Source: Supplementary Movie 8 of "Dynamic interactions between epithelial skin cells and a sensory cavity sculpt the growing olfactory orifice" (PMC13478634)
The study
The authors study the olfactory orifice (future nostril), a hole that opens in the skin epithelium above the olfactory placode of zebrafish embryos at about 28-34 hours post-fertilization (hpf). They use live imaging, laser ablation, drugs and tissue-specific genetic tools to ask what controls the size and shape of the hole after it opens.

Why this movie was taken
It is part of the tests of ERK signalling. A Tg(krt4:lynGFP) embryo, with GFP on the membranes of peridermal skin cells, was treated with PD184352, an inhibitor of MEK1/2 (upstream of ERK). Membranes appear dark on a light background. Single panel, confocal maximum projection, dorsal view, anterior to the top, lateral to the left. The file opens with a title card; filming covers 32 to 38 hpf, one frame every 10 min, with a clock in minutes at top left. Filming was limited to 6 h because the embryo drifted in z. Scale bar 20 µm. The orifice is not labelled in the frame shown.

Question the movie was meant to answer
How do the orifice and the surrounding skin cells behave over time when MEK/ERK signalling is inhibited?

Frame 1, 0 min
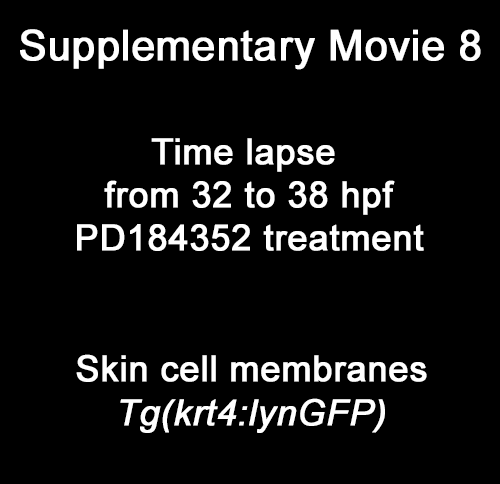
The periderm, the flat outermost layer of the embryonic zebrafish skin, covers the olfactory placode, where sensory neurons are forming beneath it. These neurons can sample odours in the outside water only once the skin opens above them, and the orifice forms between about 28 and 34 hpf. Peridermal cells are joined by tight and adherens junctions, so the rim cells must hold a free edge while their neighbours keep the sheet sealed. In wounded epithelia, a free edge usually triggers closure through actomyosin cables and crawling; a developmental opening has to resist or balance that response, probably through the tension of the surrounding skin and forces from the placode below.

PD184352 blocks MEK1/2 and so prevents ERK phosphorylation. In other epithelia, ERK activity promotes cell migration, contractility and proliferation, and often spreads from wound edges, so its loss could alter how rim cells move, change shape or rearrange. LynGFP, anchored in peridermal membranes, will outline each cell and the hole, although it does not report ERK activity or force.

This frame is only the title card, confirming treatment and the 32 to 38 hpf window. It shows no tissue, so the orifice's starting size and shape remain unknown.

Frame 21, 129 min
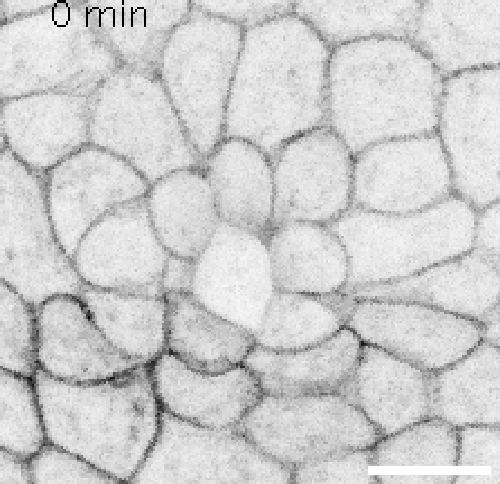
The olfactory orifice is already open at 32 hpf, the true start of filming by the movie's own clock, so this frame gives a baseline rather than a response. About six peridermal cells border a gap roughly 13 by 17 µm. The gap lacks even the faint lynGFP signal that the flat faces of intact cells give in projection, which supports a real break in the periderm rather than a pale cell. Between the two lateral rim cells, a strip about 4-5 µm across also reaches the gap. A faint line separates it from the large lateral cell behind, so it may be that cell's tip or an overlapping process of a neighbour.

The rim cells are mostly smaller than those farther out, and several posterior neighbours curve around the opening, but the hole itself is angular, tapering posteriorly between two rim cells. Its straight posterior-lateral margin could reflect tension along that free edge, or simply the shape of one cell; lynGFP cannot distinguish these. The surrounding cells remain in continuous contact, so the opening is local. The untreated embryo filmed in the same study starts with a hole of similar area, about 130 µm². Because the start of PD184352 exposure is not given, this frame cannot show whether opening itself needs MEK/ERK activity.

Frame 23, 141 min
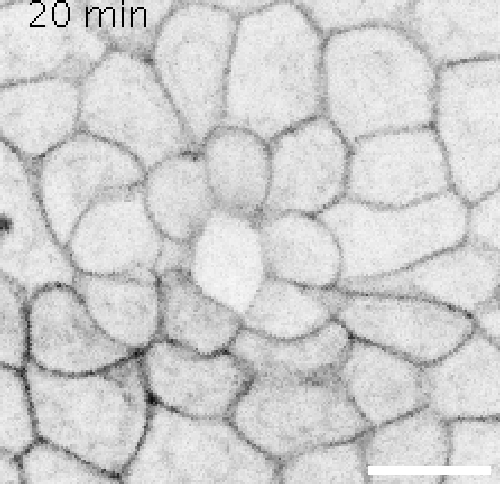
The orifice stays open and keeps its ring of neighbours through the first 20 min of filming, while the rim draws in slightly. The gap goes from roughly 13 by 17 µm to about 11.5 by 16 µm, losing about 15% of its area, with most of the narrowing across the medial-lateral axis and in the second 10 min. The same peridermal cells border it, and no cell visibly divides, leaves or inserts into the rim, so the cells probably adjusted their shapes rather than exchanging neighbours. Mild contraction of the free edge or pushing by surrounding cells could do this, but a small tilt of the drifting embryo could too, so this is not yet evidence of closure.

Far lateral to the rim, a large peridermal cell condenses a lynGFP-rich spot, faint at 0 min and dense by 20 min, possibly internal membranes gathering as it enters mitosis. Posterior-lateral to the orifice, a small cell rounds up against its crescent-shaped neighbour, suggesting that forces still shift locally across the sheet. The orifice of the untreated embryo in the same study also shrinks over its first 20 min, by about a quarter, so this early narrowing need not come from MEK inhibition.

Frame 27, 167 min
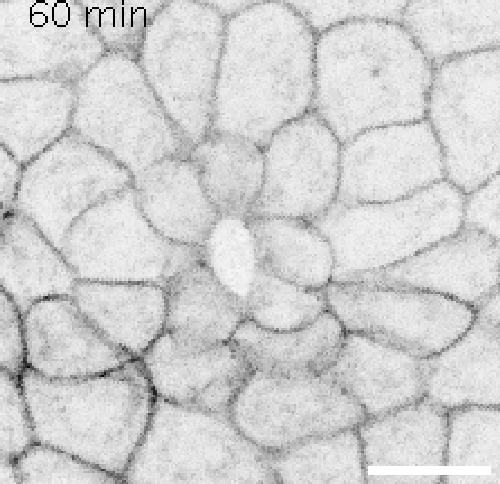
The orifice now shrinks substantially while the periderm around it stays sealed, going from roughly 11.5 by 16 µm to about 7.5 by 13 µm, close to half its area. It narrows at every step, fastest in the first 10 min, and becomes a slim oval elongated along the anterior-posterior axis. Most cells farther out keep their areas to within about a tenth, which argues against tilt. The anterior-lateral rim cell spreads toward the gap, and the large lateral cell behind the rim expands by about a tenth. No rim cell visibly divides, so shape change probably does most of the work. A contracting actomyosin rim or inward pushing by lateral skin could drive it; lynGFP shows neither.

The far-lateral cell with the lynGFP-rich spot apparently divides: by 40 min a new border separates its posterior part from the rest, and the spot is gone from that daughter by 60 min. The edge of the field hides part of it, but mitosis evidently can finish with MEK inhibited. Posterior-lateral to the hole, the small rounded cell and its crescent-shaped neighbour straighten their shared border, so local tension has probably shifted.

The untreated orifice also falls to about half its starting area by 50 min, so shrinkage this early is not specific to the inhibitor.

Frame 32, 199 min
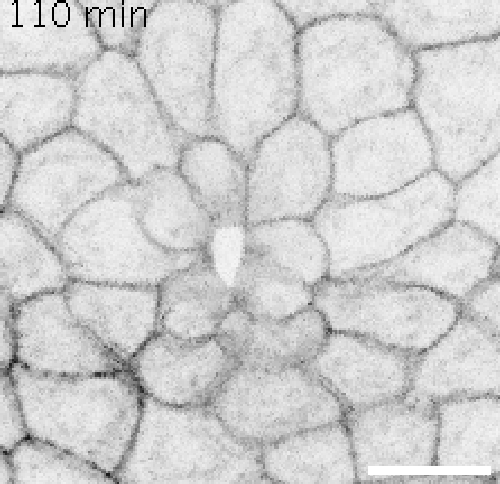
The orifice keeps closing down with MEK inhibited but stays open, falling to about 5 by 10 µm, roughly half its area at 60 min. The order changes: little happens in the first 10 min, then the opening mainly shortens along the anterior-posterior axis until about 90 min, and its sharpest narrowing comes in the last 10 min. The anterior rim cell elongates and tapers toward the gap, whose anterior end becomes blunt while the posterior end stays pointed. Rim cells thus seem to advance at different times and places, rather than tightening evenly like a single purse-string.

The two lateral rim cells converge beside the hole, squeezing the strip between them into the tapered tip of the large lateral cell. By 100-110 min a lynGFP-dense spot lies between that tip and the hole, probably crowded or sloping membranes, so the ring appears to be losing a contact as well as changing shape. No rim cell visibly divides.

The curved border between the two posterior-lateral cells bows again before straightening, so the earlier straightening was a fluctuation rather than a lasting shift in tension.

The untreated orifice behaves differently over this interval, stopping its decline and holding at roughly 60-80 µm² while this one falls to about 33 µm². One embryo of each kind cannot prove a drug effect, but this is where the two part.

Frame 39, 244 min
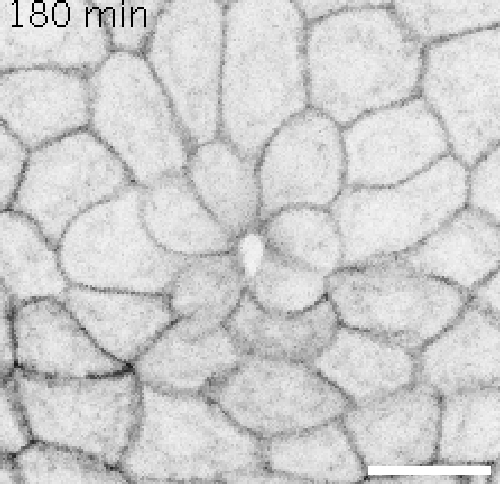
The rim cells close ranks on the lateral side while they shrink the orifice further, to about 3.5 by 6.5 µm at 180 min, under half its area at 110 min. The large lateral cell's tip draws back from the hole, and the anterior-lateral and posterior-lateral rim cells meet. Their shared border is barely present at 110 min, then reaches about 3.5 µm by 150 min and 6 µm by 180 min. Shrinkage therefore includes a local neighbour rearrangement in the ring, and not shape change alone. The lateral cell enlarges as it withdraws, so its tip may be squeezed out or pulled back.

Closure is uneven: the hole loses little area until about 140 min, then shortens along the anterior-posterior axis and narrows in small steps. The stall lasts about 30 min. Actomyosin pulses in the fly amnioserosa have periods of 1.5-6 min [PMC4656187], so this stall is too long to be one such pulse, and frames 10 min apart would not resolve them. A slower change in tension or intermittent pushing by neighbours is possible.

The anterior and lateral rim cells taper into wedges that converge on the hole in a rosette-like ring, while the two medial cells round up and show a clearer mutual border. Over the same interval the untreated orifice nearly doubles in area, so with MEK inhibited the skin seems to continue an inward phase that normally reverses.

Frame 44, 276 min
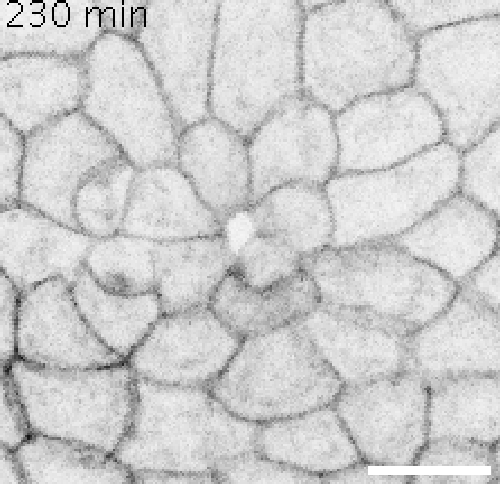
The orifice stops shrinking and partly reopens while a peridermal cell just lateral to the rim divides. Its area rises from about 13 µm² at 190 min to 23 µm² at 210 min, when it measures roughly 4 by 8 µm. It then shortens, ending blunter and still slightly larger than at 180 min. The reopening begins as the mitotic spot appears, so rim tension may have relaxed or mitotic forces nearby may have pulled on the rim; the coincidence cannot separate these.

In the dividing cell, a lynGFP-rich spot at 200 min becomes two at 210 min, which reach its anterior and posterior ends by 220 min. They are probably internal membranes gathered at the spindle poles. By 230 min a furrow has produced two daughters, and the lateral neighbour wedges into its outer side, as neighbours do at furrows in other epithelia. This cell's tip had already left the gap between the two lateral rim cells, so its mitosis did not start that rearrangement, but the rim cells broaden toward the daughters and lengthen their shared border further. MEK inhibition does not block this division, although the cell may have committed earlier.

LynGFP also thickens behind the hole, where the posterior rim cell probably folds or overlaps its neighbours.

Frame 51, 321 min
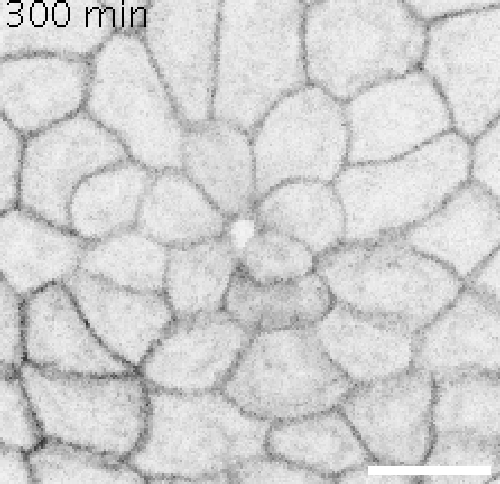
The two daughters exit mitosis and spread back into the periderm, while the orifice stays open and slowly loses area. The lynGFP-rich spot in the posterior daughter is gone by 240 min, as expected if internal membranes redisperse after mitosis. The anterior daughter then widens, gaining about a quarter in area by 300 min, and the adjoining anterior-lateral rim cell becomes slightly more compact. The posterior-lateral rim cell shows no clear trend. Any extra room that division gave the rim was therefore limited, and the spreading anterior daughter may now push its neighbour inward.

The orifice changes shape more than size. It is compact, about 4 by 5 µm, at 240 min, then lengthens into a teardrop about 6.5 µm long with a pointed posterior end by 280 min, and shortens again to roughly 3.5 by 4.5 µm at 300 min. The last change fits another closure step at the posterior corner, but the medial cell borders sharpen in the same frame, so drift in z may contribute.

The hole has become small but has not sealed after 5 h. The untreated orifice, by contrast, is by now larger than when filming began, at about 200 µm².

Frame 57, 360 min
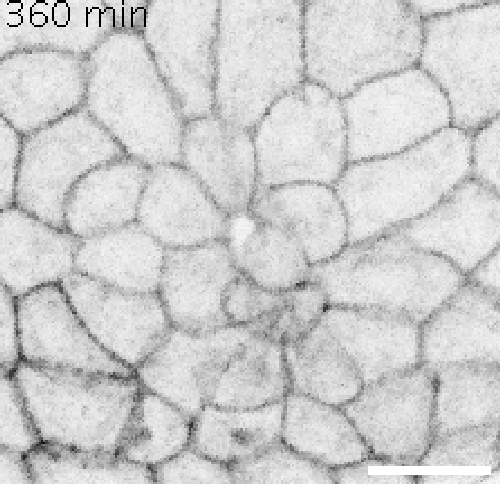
The orifice stays small while two peridermal cells posterior to it divide in succession. It dips to about two-thirds of its 300 min area at 310 min, remains below it through 330 min and recovers by 340 min, ending open at roughly 3.5 by 4.5 µm. The recovery coincides with cleavage of the nearer cell, but drift in z could also change so small a gap. The nearer cell has a single lynGFP-rich spot at 310 min and a pair at 320 min, pulls them toward its medial and lateral ends by 330 min and splits by 340 min. Its posterior-lateral neighbour follows, with one spot at 330 min and two daughters by 350 min. Divisions this late weaken my suggestion that cells dividing under MEK inhibition were already committed, though a long G2 remains possible.

The posterior-medial rim cell expands posteriorly, indenting the cell behind it, which develops two lobes around a lynGFP-dense middle. Without visible pole spots, folding or overlap under compression is likelier than division.

Over 6 h the opening lost about nine-tenths of its area without sealing. The untreated orifice, after its own early dip, ends this period well above its starting area, at about 220 µm². The contrast suggests that MEK/ERK activity is needed for the orifice to turn from shrinking to widening, although this rests on one embryo of each kind.

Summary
The periderm must keep a free edge around the olfactory orifice while sealing the skin elsewhere. By the movie's clock, the orifice is already open at 0 min (32 hpf), about 13 by 17 µm and bordered by roughly six cells. With MEK inhibited, it narrows slightly by 20 min, then shrinks to about 7.5 by 13 µm by 60 min, 5 by 10 µm by 110 min and 3.5 by 6.5 µm by 180 min. Rim cells advance at different times and taper into a rosette-like ring. Between 110 and 180 min the two lateral rim cells meet and form a new border as the tip of a lateral neighbour withdraws, so closure combines shape change with a local rearrangement. The force is not visible.

Shrinkage then pauses. The orifice reopens to almost twice its 190 min area by 210 min while that lateral neighbour divides (200–230 min), and the daughters spread back into the sheet. It slowly shrinks again, dips at 310–330 min and ends at about 3.5 by 4.5 µm while two posterior cells divide. It loses about nine-tenths of its area without sealing, and the surrounding sheet stays continuous.

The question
Under PD184352, the orifice shrinks strongly and unevenly, then remains small but open, as the frames at 0, 20, 60, 110, 180 and 360 min show. Most cells farther out keep their sizes, so tilt does not explain the loss. The untreated embryo filmed from 32 hpf in the same study starts at a similar area (about 130 µm²) and also shrinks, to about 60 µm² by 50 min. It then recovers by about 170 min and reaches about 220 µm² at 6 h, while the treated orifice falls to about 10 µm². Early shrinkage is therefore not specific to the drug; what is missing is the switch to widening. This fits a requirement for MEK/ERK activity in expansion, or in restraining closure.

Peridermal divisions continue: one apparent division at the lateral edge of the field (20–40 min), one beside the rim and two posterior. Cells in the untreated embryo divide too, so inhibition does not abolish division, but rates cannot be compared from these movies.

The movie has no ERK readout, vehicle control or drug start time, and each condition is one embryo. It cannot say whether ERK acts in the skin or in the placode beneath. Opening itself is untested, and drift in z makes small late changes uncertain.

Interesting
1. The lateral rim cells gain a shared border before their neighbour divides: it is about 3.5 µm long at 150 min and 7 µm at 190 min, and the mitotic spot appears only at 200 min. Mitotic rounding therefore did not start this exchange, though division may have lengthened the border afterwards. I am fairly confident of the order, but not whether the tip was squeezed out or pulled back. Z-stacks with a junction marker would test this.

2. The orifice reopens as the lateral cell enters mitosis, and a smaller recovery at 340 min accompanies division of a posterior cell. Divisions may briefly loosen the ring; two coincidences are weak evidence, and the second could be drift. Blocking division, or laser cuts around the rim, could test it.

3. The opening shrinks very slowly after about 180 min and never seals. Crowded rim cells or placode structures may prop it open. In the study's laser-cut movie, myosin forms a ring in the upper cavity at 32 hpf whose cut opens within seconds, so the tissue below carries tension that could act on the rim. Imaging that ring together with the skin under MEK inhibition would show whether it changes.

4. The posterior cell behind the rim folds into two lobes by 360 min without visible pole spots. It may be buckling under compression or starting to leave the sheet; I have low confidence. Side-view imaging with nuclear and caspase reporters would distinguish folding, division and extrusion.

